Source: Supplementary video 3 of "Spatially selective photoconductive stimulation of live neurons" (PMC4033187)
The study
The authors set up laser-based photoconductive stimulation on an inverted confocal microscope. Cultured rat cortical neurons (from E18 embryos, used at 12-15 days in vitro) sit on a silicon chip; light lowers the chip's electrical resistance locally, so that voltage pulses applied to the chip can be directed to the lit region.

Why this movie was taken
By file number and text it is the example for neurons on porous (mesoporous) oxidized silicon; the file has no caption of its own. One cell body loaded with the calcium dye Fluo-4 fills most of the single panel. Fluo-4 is brighter when calcium rises; intensity is shown in a rainbow colour map (dark/purple low, through cyan, blue, green and yellow, to red high). A 488 nm laser images while a 555 nm laser lights the silicon; 2 ms voltage pulses are given for about 5 s at 1, 5 or 10 Hz (which rate is not stated for this file). Sampling is coarse (40 x 20 pixels), about 31 ms per frame; printed clock 0 to 8960 ms. No scale bar in the frames shown.

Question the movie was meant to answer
Does the Fluo-4 signal in the cell body change over the recording, and if so, when and with what time pattern?

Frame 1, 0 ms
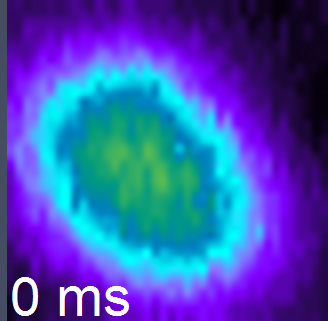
The cell body of a cultured cortical neuron is probably near its resting calcium level here, holding only a moderate Fluo-4 signal. The signal is highest in the middle of the soma, where it reaches mid-scale, and falls off smoothly toward the membrane. That gradient probably reflects the thicker, dye-filled centre, which may include the nucleus, rather than a calcium gradient, because a single-wavelength dye mixes calcium with dye amount and cell thickness. No part of the soma is near the top of the scale, leaving room for a rise, but one frame cannot prove the cell is quiet.

At rest, neurons keep cytosolic calcium near 100 nM using membrane pumps, sodium-calcium exchange and uptake into the endoplasmic reticulum. When the membrane depolarizes enough to fire, voltage-gated calcium channels open and calcium enters within milliseconds. Clearance is much slower, typically hundreds of milliseconds to seconds in the soma, so slow spikes can give separate transients while fast ones pile up.

The experiment asks whether pulses steered through the lit porous silicon beneath the cell can drive this entry. A response locked to the pulses would support that; neurons of this age also form synapses and burst spontaneously, so an isolated rise would be ambiguous.

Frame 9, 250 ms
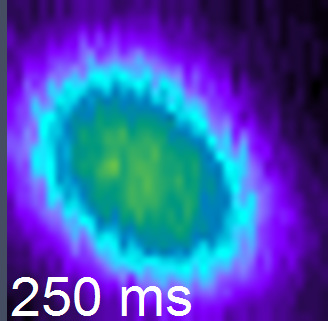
The neuron holds its somatic calcium steady over this quarter second: Fluo-4 stays at mid-scale in the centre of the soma, with no sustained rise or fall. This supports the earlier reading of a cell near rest, with calcium leak balanced by extrusion and uptake, although a steady dye signal alone cannot give the absolute level.

Small brighter patches in the centre shift from one frame to the next and do not spread or decay, so they look like photon noise at this coarse sampling rather than local calcium release. A spike-driven somatic transient usually outlasts several 31 ms frames, so a sizeable one would probably have been caught; a single spike's small rise could still hide in the flicker. Most likely the pulse train has not begun, but pulses too weak to fire the cell would look the same. This stretch therefore serves as a provisional baseline.

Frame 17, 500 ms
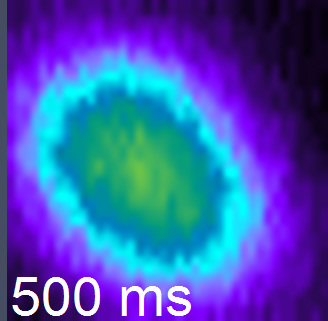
The neuron is still holding its somatic calcium steady: Fluo-4 stays at mid-scale in the centre of the soma through 500 ms, and the small changes there and along the cell margin reverse from frame to frame, as noise would. The margin does not brighten first, as might be expected if calcium were entering through the membrane and spreading inward.

The longer quiet stretch narrows the options. At 5 or 10 Hz, a train running throughout would already have delivered several pulses, and effective ones should have begun to stack calcium because somatic clearance is usually slower than those gaps. Either the train has not started, or its pulses are not driving detectable entry; at 1 Hz, the cell could simply be between pulses. Fluo-4 also shows no obvious decline, so bleaching is not visibly eroding the baseline so far.

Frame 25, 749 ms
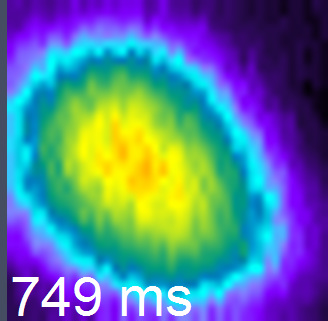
The neuron has now taken calcium into its cytosol: after a faint creep from about 560 ms, Fluo-4 climbs steeply from 624-656 ms into the upper part of the scale by 718 ms, and nearly levels off by 749 ms. Centre and margin start within the same frame, so the cell's apparent growth is its dim edge brightening rather than swelling. The two ends of the soma do not finish together, though: by 718 ms one half is almost at its maximum while the opposite half is only about three quarters of the way up.

This speed fits membrane depolarization opening voltage-gated calcium channels, probably during one or more action potentials. Channel entry lasts only milliseconds per spike; the slower climb here could reflect several spikes, or calcium spreading and binding dye. No rim-first wave is visible, but diffusion across a soma, and light from above and below the focal plane, could blur one. The lagging half may hold the nucleus or lie farther from the main site of entry. Calcium-triggered release from the endoplasmic reticulum may add to the rise.

The earlier steady stretch now serves as a true baseline. A first effective pulse is plausible, but a single onset cannot exclude a spontaneous synaptic burst; repetition at a pulse interval would favour stimulation.

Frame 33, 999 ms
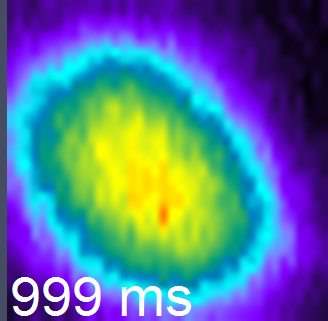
The neuron has stopped gaining calcium overall and has begun to clear it, but its two halves are out of step. Total Fluo-4 peaks at about 749-780 ms and then slips, still well above baseline at 999 ms. The half that filled first is already dimming, while the opposite half goes on brightening slowly until about 1000 ms. The outermost margin of the cell barely moves, so calcium spreading from one half to the other is a likelier reading than drift of the cell. The slow half probably includes the nucleus, which in other cultured neurons fills later than the cytosol (PMC9795003), although calcium crosses the nuclear envelope freely (PMC1950097). The lone hot spot at 999 ms is absent at 968 ms and is no larger than the flicker, so it is not evidence of local release.

A fast rise followed by slow decline fits brief channel entry, then gradual removal by membrane pumps, sodium-calcium exchange and endoplasmic reticulum uptake. Calcium unbinding from buffers, including Fluo-4 itself, would prolong the fall.

No second upward step appears over these 250 ms. That weakens the case for a 10 Hz train driving entry at every pulse, and to a lesser extent 5 Hz. A single response to a 1 Hz pulse or a spontaneous burst remains possible.

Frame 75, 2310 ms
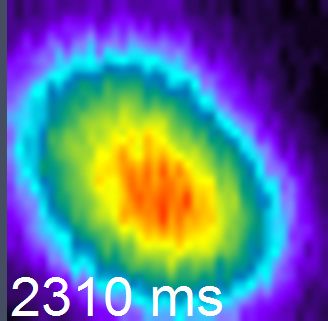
The neuron has partly cleared its first calcium load, then taken in a second before recovering. Fluo-4 falls until about 1470-1500 ms without reaching its original baseline, jumps again from about 1500-1530 ms, and peaks around 1655-1720 ms, higher than before. By 2310 ms it has declined for roughly 0.6 s yet still sits above the preceding trough. Extrusion and uptake are probably slower than the gap between bouts of entry, so the second load adds to calcium left from the first. The higher peak also shows that Fluo-4 was not saturated at the first one.

Both halves of the soma start to brighten together, again fitting spike-driven entry, but the half that lagged before again peaks later and dims less, so calcium is probably still spreading through the soma while pumps remove it. The two onsets lie about 0.87 s apart, shorter than a 1 Hz interval. Repetition strengthens the case for stimulation, but the mismatch leaves room for spontaneous bursts, for a variable delay between pulse and response, or for a faster train that evokes a response only intermittently. A third onset would be more telling.

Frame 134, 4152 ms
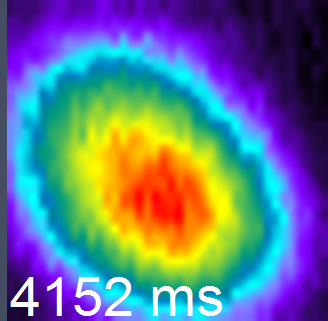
The neuron is still cycling between bouts of calcium entry and slower clearance, but its load has nearly stopped building up. Fluo-4 falls to a trough near 2500 ms, jumps from about 2530-2560 ms to a peak near 2650-2700 ms, falls again to a trough near 3465 ms, then rises from about 3500 ms to a peak near 3620-3680 ms and declines through 4152 ms. The core comes close to the top of the scale at both peaks. Each climb takes only about 0.1 s.

The four onsets so far are separated by about 0.87, 1.03 and 0.97 s. That regularity favours a train near 1 Hz over irregular spontaneous bursting, though rhythmic network bursts or intermittent responses to a faster train remain possible.

The third and fourth bouts reach almost the same peak and start from almost the same trough, so each second the pumps, exchangers and endoplasmic reticulum remove about as much calcium as one bout brings in. The steady state is set well above rest, as expected when extrusion speeds up with the calcium level. The half of the soma that lagged at first now trails less, probably because leftover calcium already fills it before each bout.

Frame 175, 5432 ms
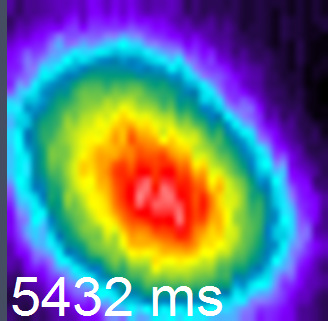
The neuron finishes clearing one calcium load, takes in another, and again starts recovering before it is back to rest. Fluo-4 reaches a trough near 4430 ms, rises from about 4460-4500 ms, is highest around 4810-4900 ms with parts of the core at the display ceiling, and then declines through 5432 ms.

This entry began about 0.97 s after the last one, which strengthens the case for pulses near 1 Hz, although rhythmic network bursting is not excluded. Its shape is new: after a quick first step, Fluo-4 goes on creeping upward, so most of the climb takes about 0.2 s instead of 0.1 s and the peak comes about 0.4 s after onset. The centre finishes rising last. Entry has probably become longer, through repeated spikes, a lasting depolarization or release from the endoplasmic reticulum, but voltage is not recorded.

The load builds up again after the previous two nearly equal bouts: at 5432 ms the soma is brighter than at 4371 ms, although both fall late in a decline. Pumps, exchangers and endoplasmic reticulum uptake are probably lagging behind this longer entry. Another entry is due about now. If a roughly 5 s train began with the first response, entry should soon stop, and a long uninterrupted decline would test that.

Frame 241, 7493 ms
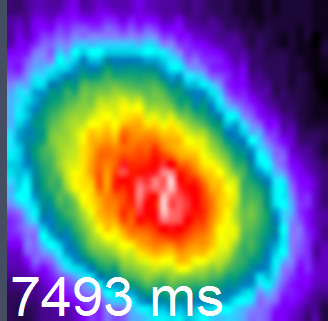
The neuron takes in one more calcium load, the largest level of the recording, and then only clears it. Fluo-4 turns upward at about 5430-5460 ms, climbs for longer than in any earlier bout (most of the rise takes about 0.35 s), and stays on a broad top from about 5.9 to 6.25 s. The core is pinned at the display ceiling, but the dimmer margin shows the same slow climb and rounded top, so the shape is not just clipping. From about 6.3 s the signal falls gradually across the whole soma through 7493 ms.

No second step appears near 6.3-6.4 s or near 7.4 s, when the roughly one-second rhythm would have called for one. The rhythm has therefore stopped, as expected if a train of roughly 5 s has ended, though a pause in rhythmic network bursting would look the same. The long climb probably means that entry outlasted a brief spike, through further spikes, a lasting depolarization or release from the endoplasmic reticulum; a 2 ms pulse alone would not be expected to drive it.

At 7493 ms the core is still about as bright as at 5432 ms, despite longer clearance. Removal by pumps, exchangers and the endoplasmic reticulum is probably working through an accumulated load.

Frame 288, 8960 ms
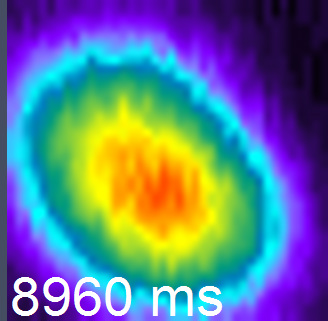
The neuron is now only clearing calcium: Fluo-4 dims gradually across the whole soma from 7493 to 8960 ms, and the core drops from near the display ceiling to the upper-middle of the scale. No new rise appears. Bouts earlier recurred about every 0.97 s, but none has begun for about 3.5 s, so repeated entry has almost certainly stopped. Six entries spanned about 640 to 5460 ms, 4.8 s in all, which fits a 5 s train near 1 Hz. Without a pulse record a rhythmic network burst that ended is still possible.

Clearance has slowed. At the same Fluo-4 brightness, the soma now dims less than half as fast as it did between earlier bouts, and at the last frame it has only come back to about its 2310 ms level, far above baseline. Pumps and exchangers are probably working against calcium leaving buffers, and perhaps mitochondria or the endoplasmic reticulum, which filled during the longer late bouts. A small continuing entry would look the same. Bleaching cannot explain a slower fall, since it would speed the dimming.

Overall, somatic calcium was flat at first, then rose in six roughly once-per-second bouts, the last two longer, then slowly decayed.

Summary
A neuron holds cytosolic calcium low with pumps, sodium-calcium exchange and endoplasmic reticulum uptake. Depolarization opens voltage-gated calcium channels, and entry outpaces clearance. Here somatic Fluo-4 stays flat until about 560 ms, creeps up slightly, then climbs steeply from 624-656 ms within roughly 100 ms. Five further bouts begin near 1.5, 2.55, 3.5, 4.5 and 5.45 s, six in all, and none follows. Each bout starts before the previous load is cleared, so calcium stacks over the first three bouts, nearly levels off at the fourth, and climbs again in the last two, whose rises are longer. Fluo-4 is highest at about 5.9-6.25 s. From about 6.3 s the neuron only clears calcium, yet at 8960 ms it remains well above its 0-500 ms baseline. Channel entry during spikes is the likely source, but neither voltage nor channels were measured.

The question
Yes, Fluo-4 changes clearly. It is flat at first, rises in six partly decaying bouts between about 640 ms and 5.5 s, reaches a broad top near 6 s, then declines without full recovery. Onsets are 0.87-1.03 s apart, 0.97 s on average, and span 4.8 s. The movie answers the timing question clearly, but the cause only partly. The rhythm and length suit a 5 s train of 1 Hz pulses and do not suit a response to every pulse at 5 or 10 Hz. The paper's three other movies strengthen this: each shows a different neuron with bouts about 1.0 s apart, starting near 0.55-0.6 s and last beginning near 5.6 s, a shared schedule that spontaneous bursting would hardly produce. Still, no pulse marker or unstimulated control is shown, and the first interval here is about 0.1 s short, so some contribution from network activity remains possible.

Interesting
1. Calcium clearance slows after the last bout: at the same brightness, Fluo-4 falls less than half as fast as between earlier bouts, and at 8960 ms the soma is only back to its 2310 ms level. Mitochondria or the endoplasmic reticulum may be returning stored calcium, or a little entry may continue. The slow tail is fairly certain, its cause is not. Blocking mitochondrial uptake or sodium-calcium exchange, with less dye to limit buffering, would test this.

2. The two halves of the soma are out of step. In the first bout one half peaks about 0.14 s after onset and soon dims, while the other peaks about 0.4 s after onset and holds its calcium longer; the lag shrinks in later bouts. Calcium may be spreading across the soma or into the nucleus, which lags the cytosol in other cultured neurons (PMC9795003). The lag is fairly certain, its anatomy is not. A nuclear stain with a nuclear-targeted calcium indicator would settle it.

3. The last two bouts climb two to five times more slowly than the first four. Lasting depolarization can raise somatic calcium without extra spikes (PMC11452489), and ryanodine receptors on the endoplasmic reticulum add to long trains (PMC9795003). Network recruitment is another option. The slower rise is fairly certain, its cause is not. Recording voltage and pulse times, then blocking synapses or ryanodine receptors, would decide.

